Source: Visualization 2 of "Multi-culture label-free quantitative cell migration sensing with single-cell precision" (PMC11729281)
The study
The authors build a system of three identical lensless holographic microscopes sharing one laser, to film several living cultures simultaneously under the same conditions. They test it on mouse glial restricted progenitors (mGRPs) with different doses of neuregulin-1.

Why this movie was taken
It is one of three parallel recordings (control, 10 and 50 ng/ml neuregulin-1); this should be the 10 ng/ml culture, imaged by camera 2. Neuregulin-1 was added upon seeding; cells were passaged into glass-bottom dishes before recording. There is no stain: each grey image is a phase (optical thickness) reconstruction from five holograms, and by the authors' convention cells have negative phase relative to background. Single panel. The paper states one reconstruction every 5 min for 68.5 h; the printed clock runs from 00:00 to 68:20 h. Many file frames are apparently repeats, so the displayed interval may be about 10 min. Scale bar 200 µm.

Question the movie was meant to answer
How do individual cells in this culture move over nearly three days, for comparison with the other two cultures?

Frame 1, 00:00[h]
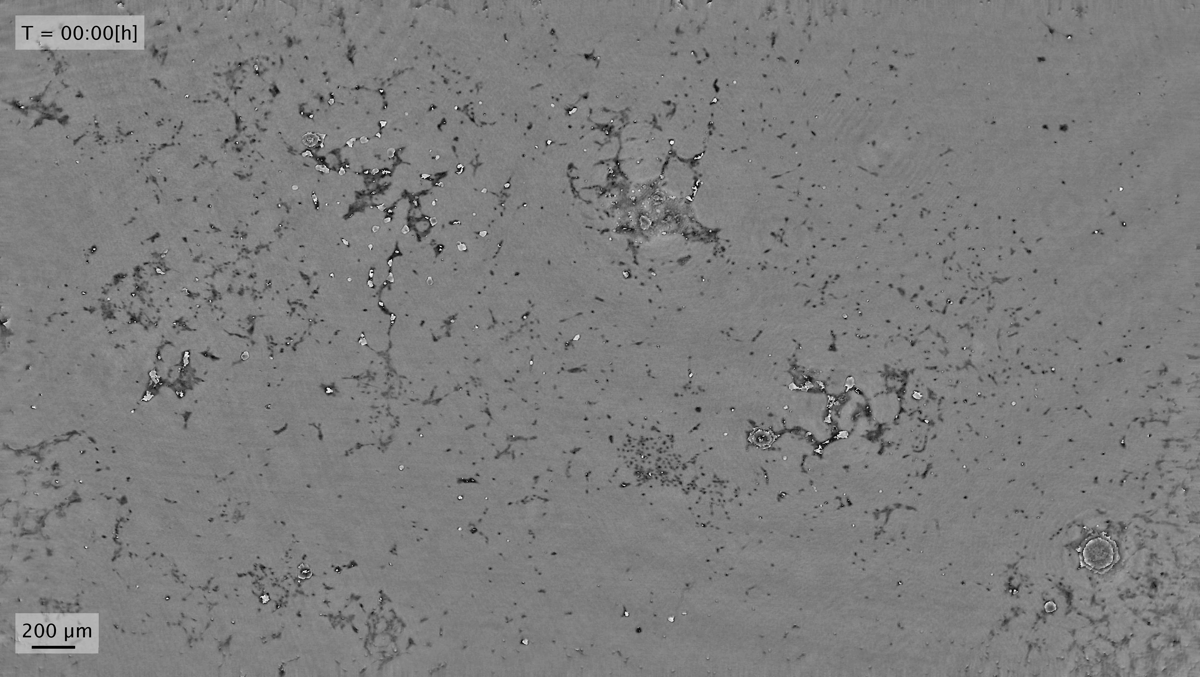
Mouse glial restricted progenitors are migratory, dividing precursors that can mature into oligodendrocytes or astrocytes. Such cells crawl by pushing out actin-driven processes, gripping the substrate through integrins and pulling the cell body along, while contacts with neighbours can hold them back or redirect them. Neuregulin-1 acts on ErbB receptor tyrosine kinases; in glial lineages this signals through PI3K–Akt and MAPK pathways and can alter survival, proliferation and motility. This culture, probably the 10 ng/ml dose, has had the ligand since seeding, so there is no untreated baseline here and any dose effect must come from comparison with the parallel dishes.

The progenitors are already attached but unevenly spread. Many sit alone or in loose groups, some compact and some elongated with short processes, leaving much open substrate to crawl into. Others form branched, multicellular strands and thick clusters, and one patch holds many small, separate cell bodies packed closely together. Dark contrast reports optical thickness, so the strands are probably piled or contracted cells. The bright bodies along them are probably rounded, thick cells whose phase has wrapped, and could be dividing, poorly attached or dying. One frame cannot separate these, nor show who is moving.

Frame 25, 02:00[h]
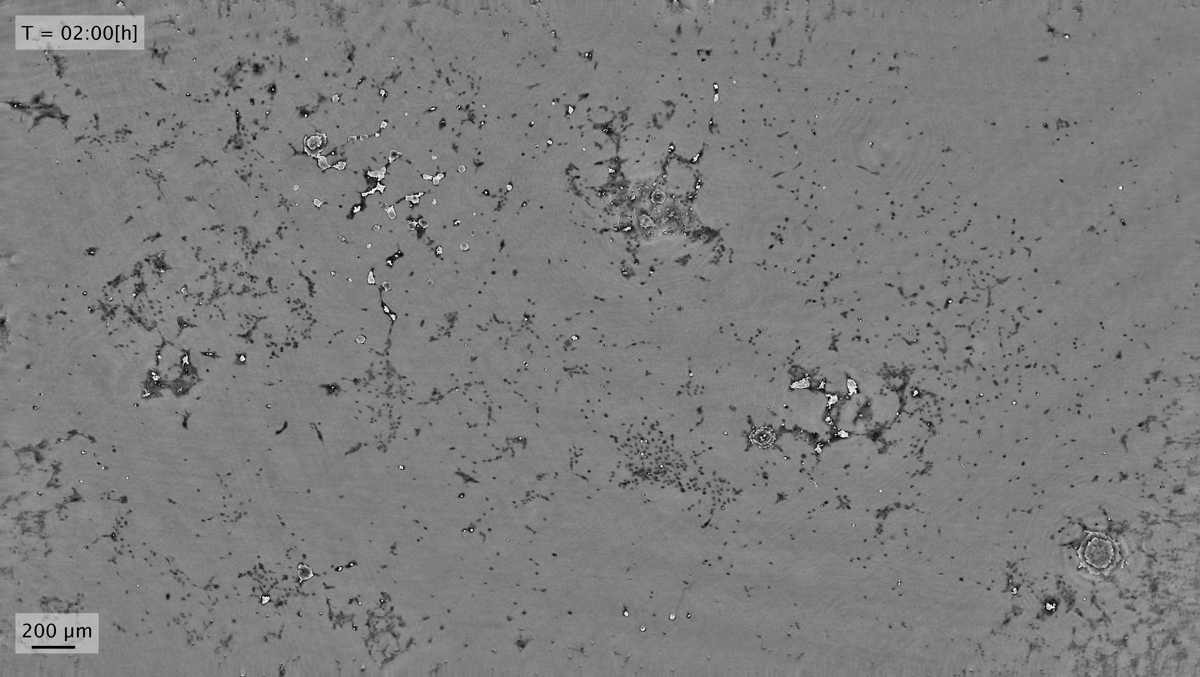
The thickest progenitor clusters are pulling themselves together, while most other cells stay attached and make only short local moves. In the branched upper-left cluster, the broad strands shrink stepwise over the two hours into separate, thicker clumps. The chain below it also shortens and breaks into fewer beads. Cell–cell adhesion and actomyosin tension are probably winning over grip on the substrate there, so cells retract and pile up. Weak attachment after passaging or cell stress could give the same result, and nothing here shows which.

The bright bodies in this cluster grow larger and fewer as the strands shrink, so many are probably multicellular clumps with wrapped phase rather than the single rounded cells I suggested earlier. Compaction is not universal: the neighbouring upper-central cluster largely keeps its outline. The dense patch of small cells stays a loose group of separate bodies, so its cells are not joining into a strand. A neuregulin effect cannot be judged from this dish alone.

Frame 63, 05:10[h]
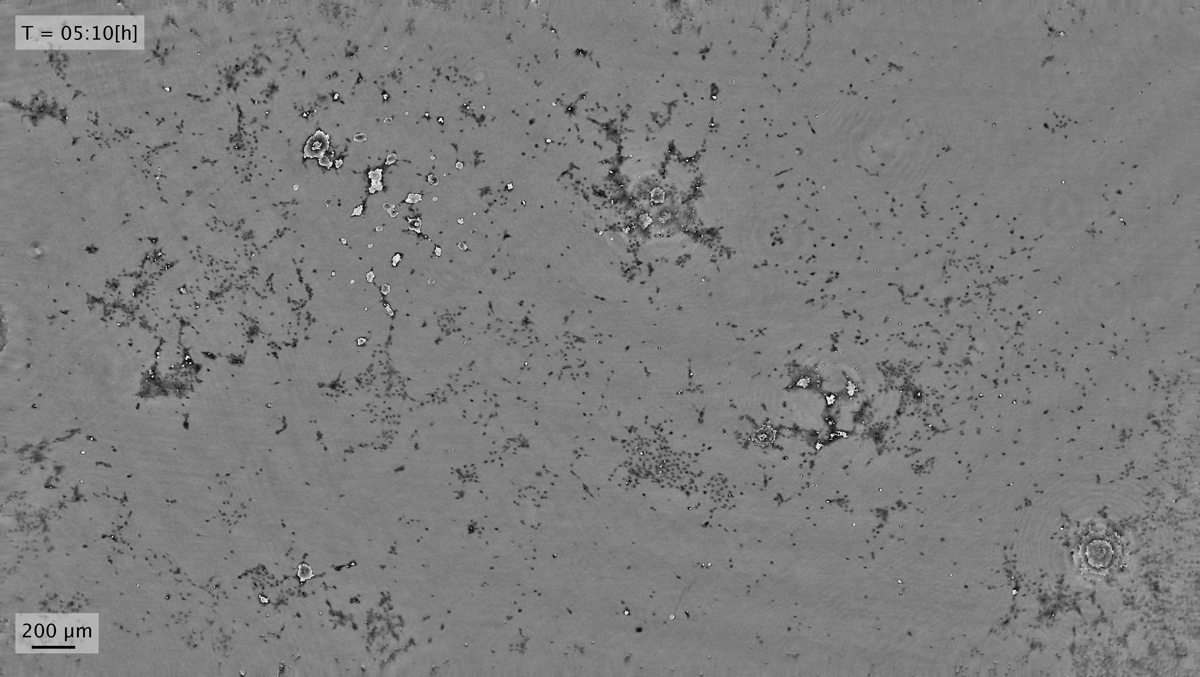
The progenitors now take opposite courses in different clusters: the upper-left strands keep contracting while clumps elsewhere, including some thick ones, loosen and spread. In the upper-left cluster, the branched main piece draws in its arms steadily over three hours into one compact body, and the chain below rounds into separate beads. This fits cell–cell cohesion and actomyosin tension still outcompeting substrate grip, although failing attachment could look the same.

Elsewhere adhesion to the substrate seems to be winning. In the left cluster, the thick, phase-wrapped lobes melt into a flat, dark sheet, and their wrapped area falls by about two thirds. The dark, thick clump near the lower-right corner opens early into a loose group, and several small compact clumps near the centre resolve into clusters of distinct, paler bodies. These cells are probably flattening and crawling apart; separate bodies becoming visible need not mean division. The dense small-cell patch stays loose and makes only short rearrangements.

The upper-central cluster, stable earlier, now shows distinct thick lumps in its core while its arms persist, so it may be starting to compact too.

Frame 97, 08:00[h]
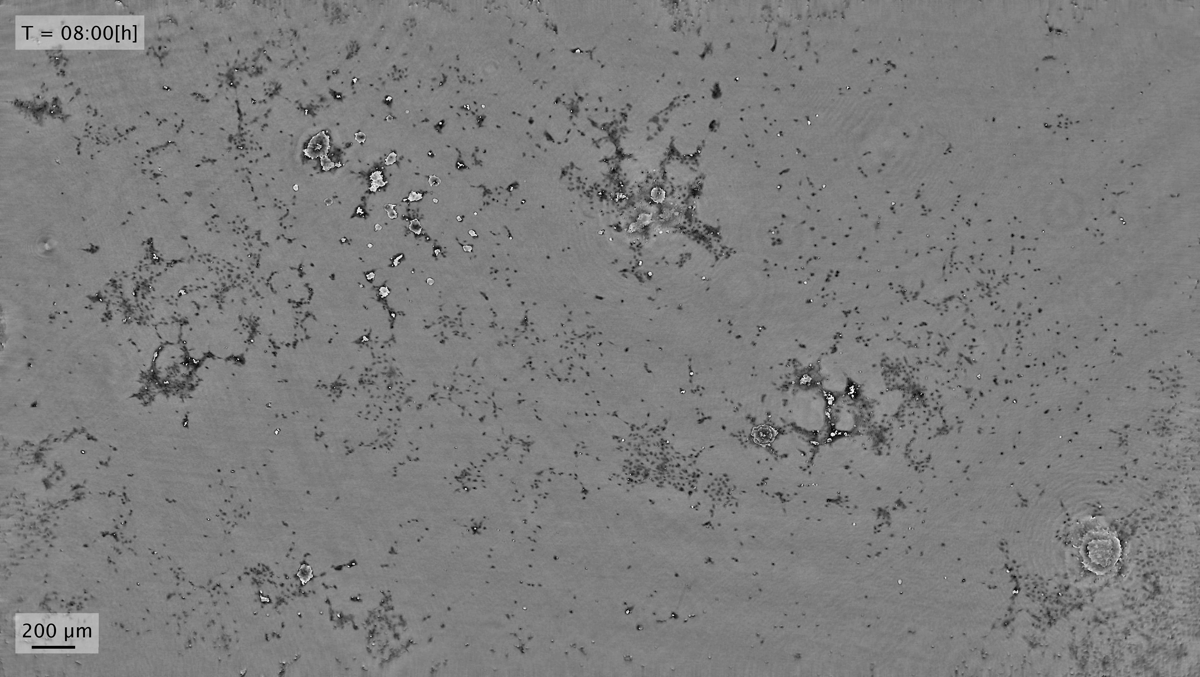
The balance is tipping from contraction toward spreading: most upper-left clumps have stopped shrinking and are regaining grip on the substrate. The beads of the broken chain and their neighbours hold position, but over the later part of the interval many gain dark, uneven skirts and short extensions. These are probably cells at the clump edges pushing out lamellipodia and forming integrin adhesions. That makes wholesale death or permanent detachment less likely for these beads, though cells inside them could still be failing.

Looser groups also continue to open. Below the beads, cells in the sparse patches become more evenly spaced, and an upper right arm of the upper-central cluster resolves into separate bodies. Local crawling could explain this without division.

The core of that cluster stays thick, and two lower lumps become one irregular body. They may have fused, but wrapped phase can also change such outlines. So my suggestion that the whole cluster might compact is not supported. The large lower-right aggregate keeps its rounded outline, but its nested, even rings become irregular and many separate cells now dot the substrate around it. Its surroundings are dispersing, and its own height is probably beginning to change.

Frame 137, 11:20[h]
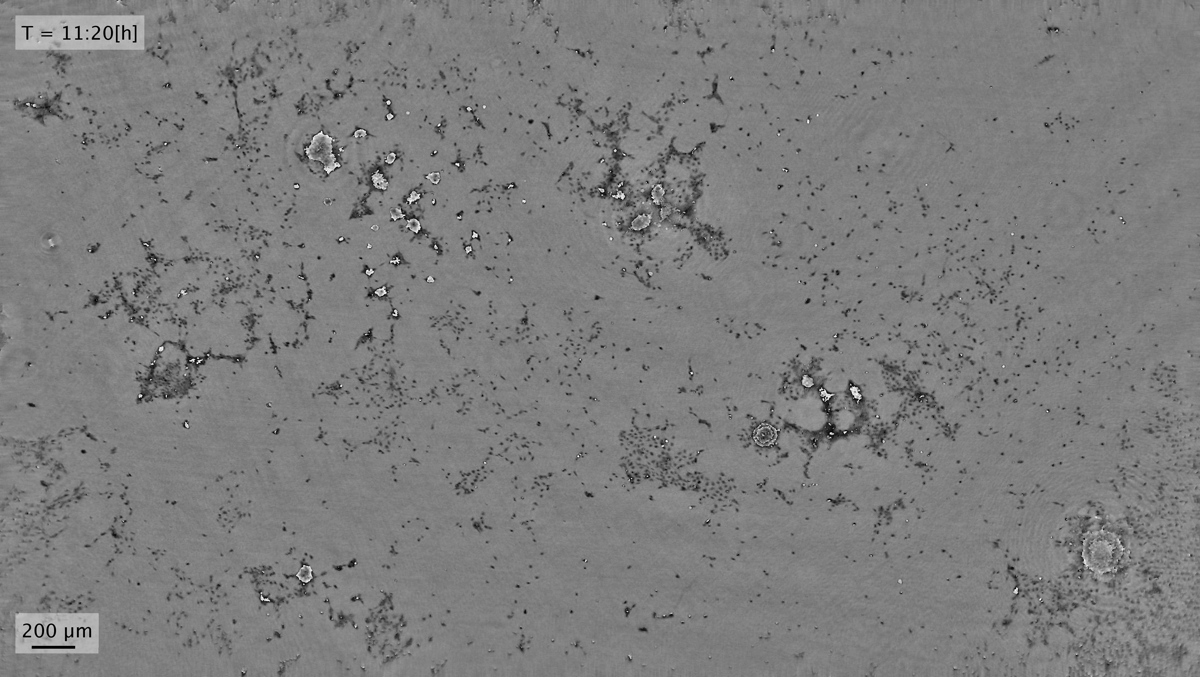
Spreading and compaction now run side by side: edge cells and some thick bodies flatten outward while the upper-central core gathers into lumps. In the upper-left group, one clump opens within the first hour into a dark triangular sheet that then persists, and another low in the old chain spreads more slowly. Such cells are probably extending lamellipodia and building integrin adhesions, which supports the earlier view that many clumps remain viable. Most other beads keep thick centres. The large lobed body beside them merges its two lobes and broadens slightly, while its dark centre and the wrapped spot inside it give way to an even, paler interior. Losing an inner wrap contour without shrinking fits a body that is getting lower, probably as its cells slide outward, although defocus could contribute.

The upper-central core separates into rounder, discrete lumps while its arms persist. I dismissed compaction there too firmly; it appears confined to the core. In the right-central cluster, the thick strand thins and gathers toward a few compact bodies late in the interval, probably through actomyosin tension, though detachment could look similar.

The scattered progenitors shift locally but do not fill the open substrate, and the large lower-right aggregate keeps its rounded outline.

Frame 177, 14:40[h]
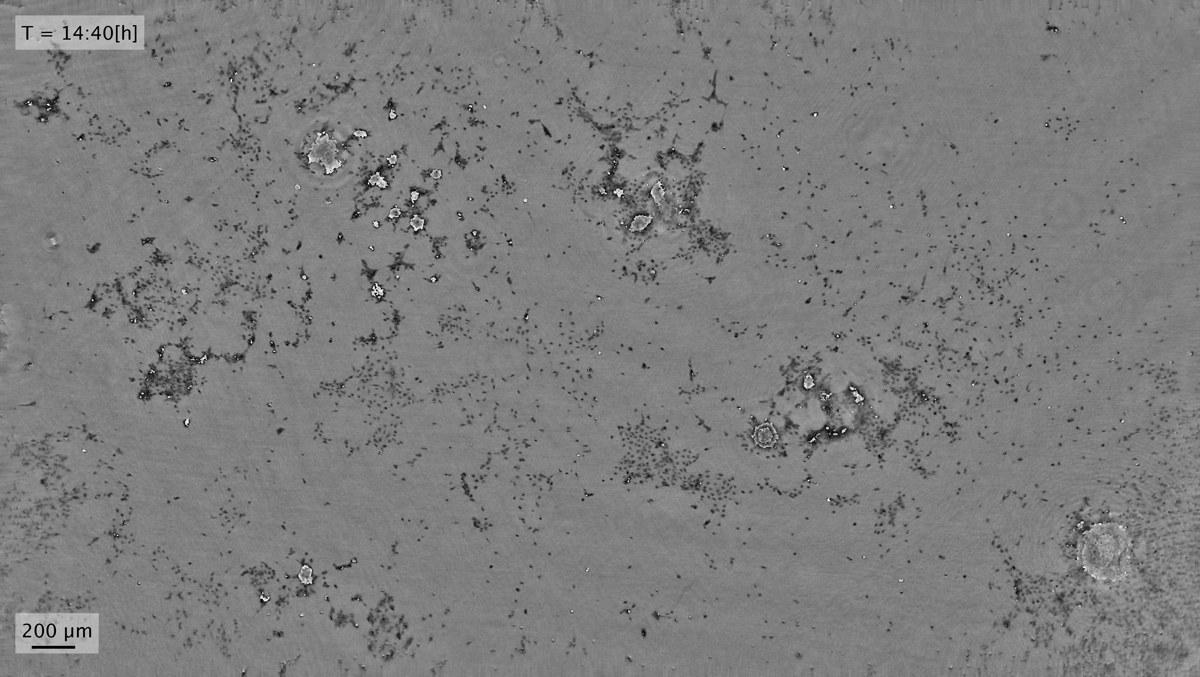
Substrate grip is gaining ground in the smaller clumps, and the thickest aggregates hold together while probably becoming broader and flatter. In the upper-left group, several beads lose most of their thick, phase-wrapped cores and become dark, ragged clusters. The pair of beads at the right of the group does this clearly between about 13:00 and 13:40. Their cells are probably flattening outward through lamellipodia and new integrin adhesions, as cells that remain viable would.

The spreading is not steady, however. A low clump of the old chain rounds up near 12:00, then reopens and lengthens. The triangular sheet, which I said persisted, draws down into smaller dark pieces by the end. Adhesion and actomyosin tension therefore probably remain closely balanced, although phase wrapping can exaggerate such switches.

The open-centred left cluster fills in as a patch of closely packed cells, probably by inward crawling. The main lumps of the upper-central core persist, while scattered progenitors shift only locally. The large lower-right aggregate is now about 250 µm across against about 200 µm at the start, and its once nested rings have given way to a single ragged rim. Fewer wrap contours across a wider body fit flattening, though defocus prevents a firm height reading.

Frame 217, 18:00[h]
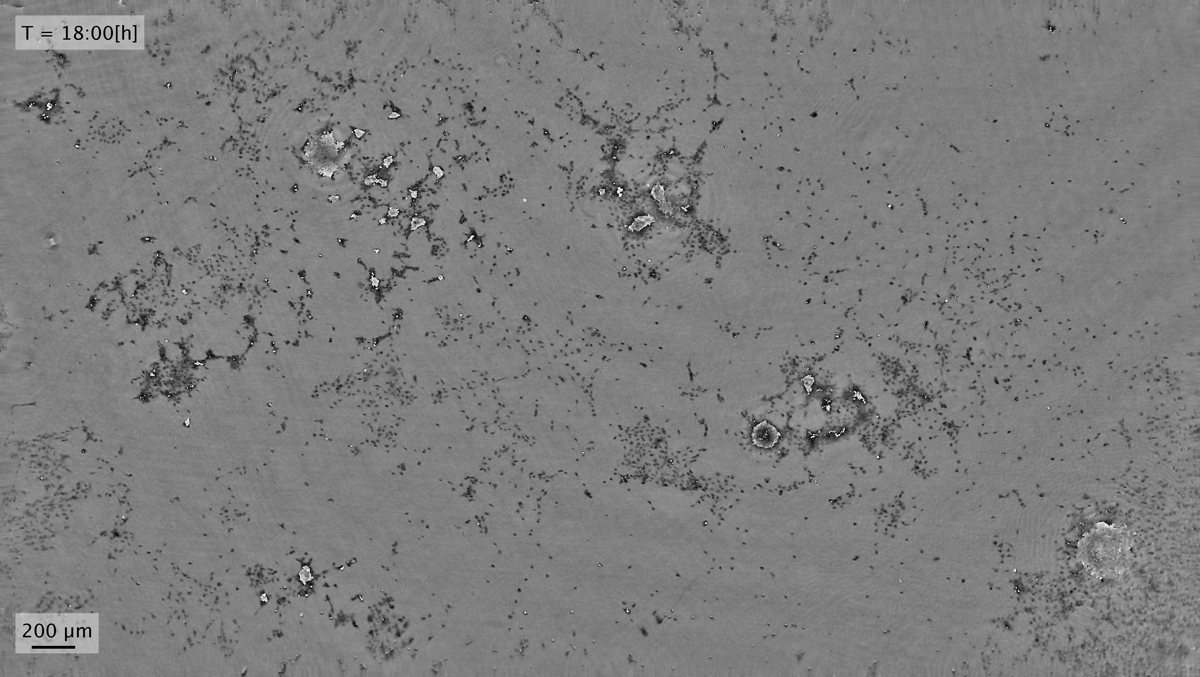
Cohesion is regaining ground in the small clumps, while single progenitors keep dispersing between them. In the upper-left group, most beads again hold thick, sharply bounded cores with only short dark skirts, so the spreading I stressed last time was largely temporary. To their lower right, a loose rosette of cells draws in by about 16:20, leaving a compact body with short arms. The low chain clump does the opposite first: its thick core opens into a dark, ragged cluster by 16:20, then a core reforms by 17:00 while its arms remain. Arms probably grip through integrins as actomyosin tension pulls cells inward, although wrapped phase can exaggerate core changes.

Below them, the loose patches blur into a more even scatter with short files of cells, as local crawling would produce; division is not resolved. The large bodies follow a different course. The round body in the right-central cluster loses its inner wrapped ring, leaving one sharp rim, a dark centre and a darker skirt outside. If phase falls steadily from edge to centre, this means a lower body with gentler edges. The upper-left lobed body also begins to lose its bright interior. The upper-central lumps and the large lower-right aggregate persist.

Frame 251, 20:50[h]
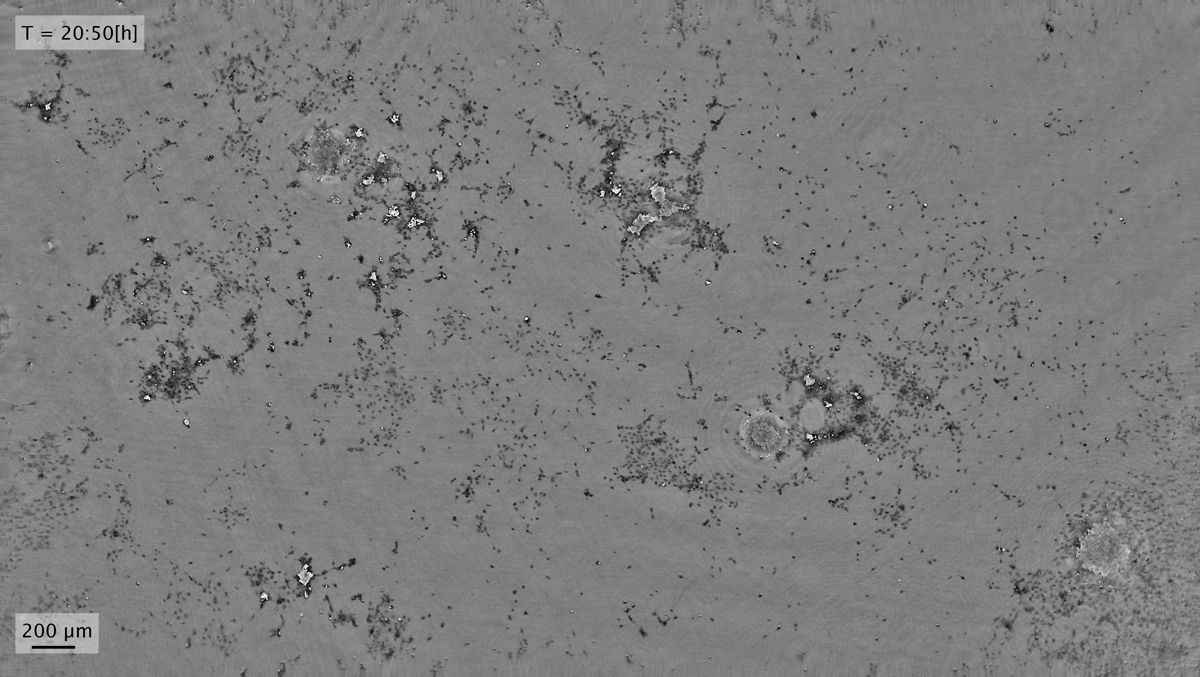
The thickest aggregates are spreading out as three-dimensional bodies, and smaller clumps are loosening again. The upper-left lobed body loses most of its bright, wrapped interior between about 18:40 and 20:50 and becomes a mottled patch without a sharp rim. The round body in the right-central cluster holds its sharp rim until about 19:20; then the thick core shrinks inside a widening pale skirt, and the whole grows from about 130 to 195 µm across by 20:50. A retreating core within an advancing margin fits cells sliding outward as the body slumps, at roughly the pace of the fastest isolated cells here. Faint surrounding rings mean lifting and defocus cannot be ruled out. The cells beside it close into a denser, darker band around a smooth, rounded gap, probably under shared actomyosin tension.

In the upper-central core, one lump sends out an arm by about 19:20, and the two main lumps then nearly join. Cohesion therefore still dominates there, against the separation I described earlier.

The upper-left beads shrink to small, thick cores within dark, ragged edges, and the strand at the lower edge of the left cluster breaks into loose groups. Edge cells are probably regaining grip and crawling outward. Scattered progenitors move only locally.

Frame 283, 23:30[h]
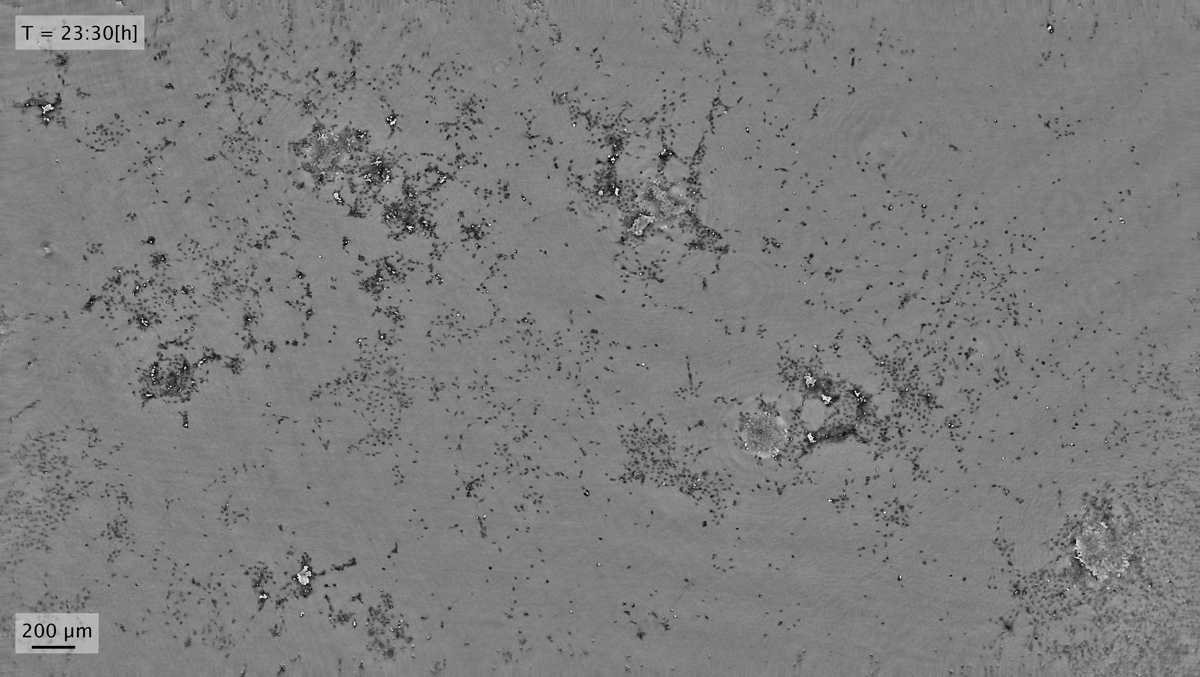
Substrate grip is now winning across most of the culture, and even the thick aggregates loosen. In the upper-left group, the low chain clump opens by about 21:40 and stays open. The larger beads follow more gradually, losing most of their thick, phase-wrapped cores as separate dark cell bodies appear around them. Wrapped area across the field falls to its lowest so far near 23:30. The progenitors are probably flattening through lamellipodia and new integrin adhesions, then crawling short distances outward. The neighbouring lobed body, already mottled, turns granular as dark cells appear through and around it, closing the gap to these beads.

In the upper-central core, the upper main lump fades into a mottled patch between about 22:10 and 23:30 while the lower one persists, so the near-joining I described did not lead to lasting fusion. The right-central round body stays broad, but its margin turns patchy and small dark cells ring it, which favours outward spreading over lifting. More dark cells also emerge around the lower-right aggregate late on, probably spreading from its margin, though changing phase wrapping could contribute. Scattered progenitors still move only locally.

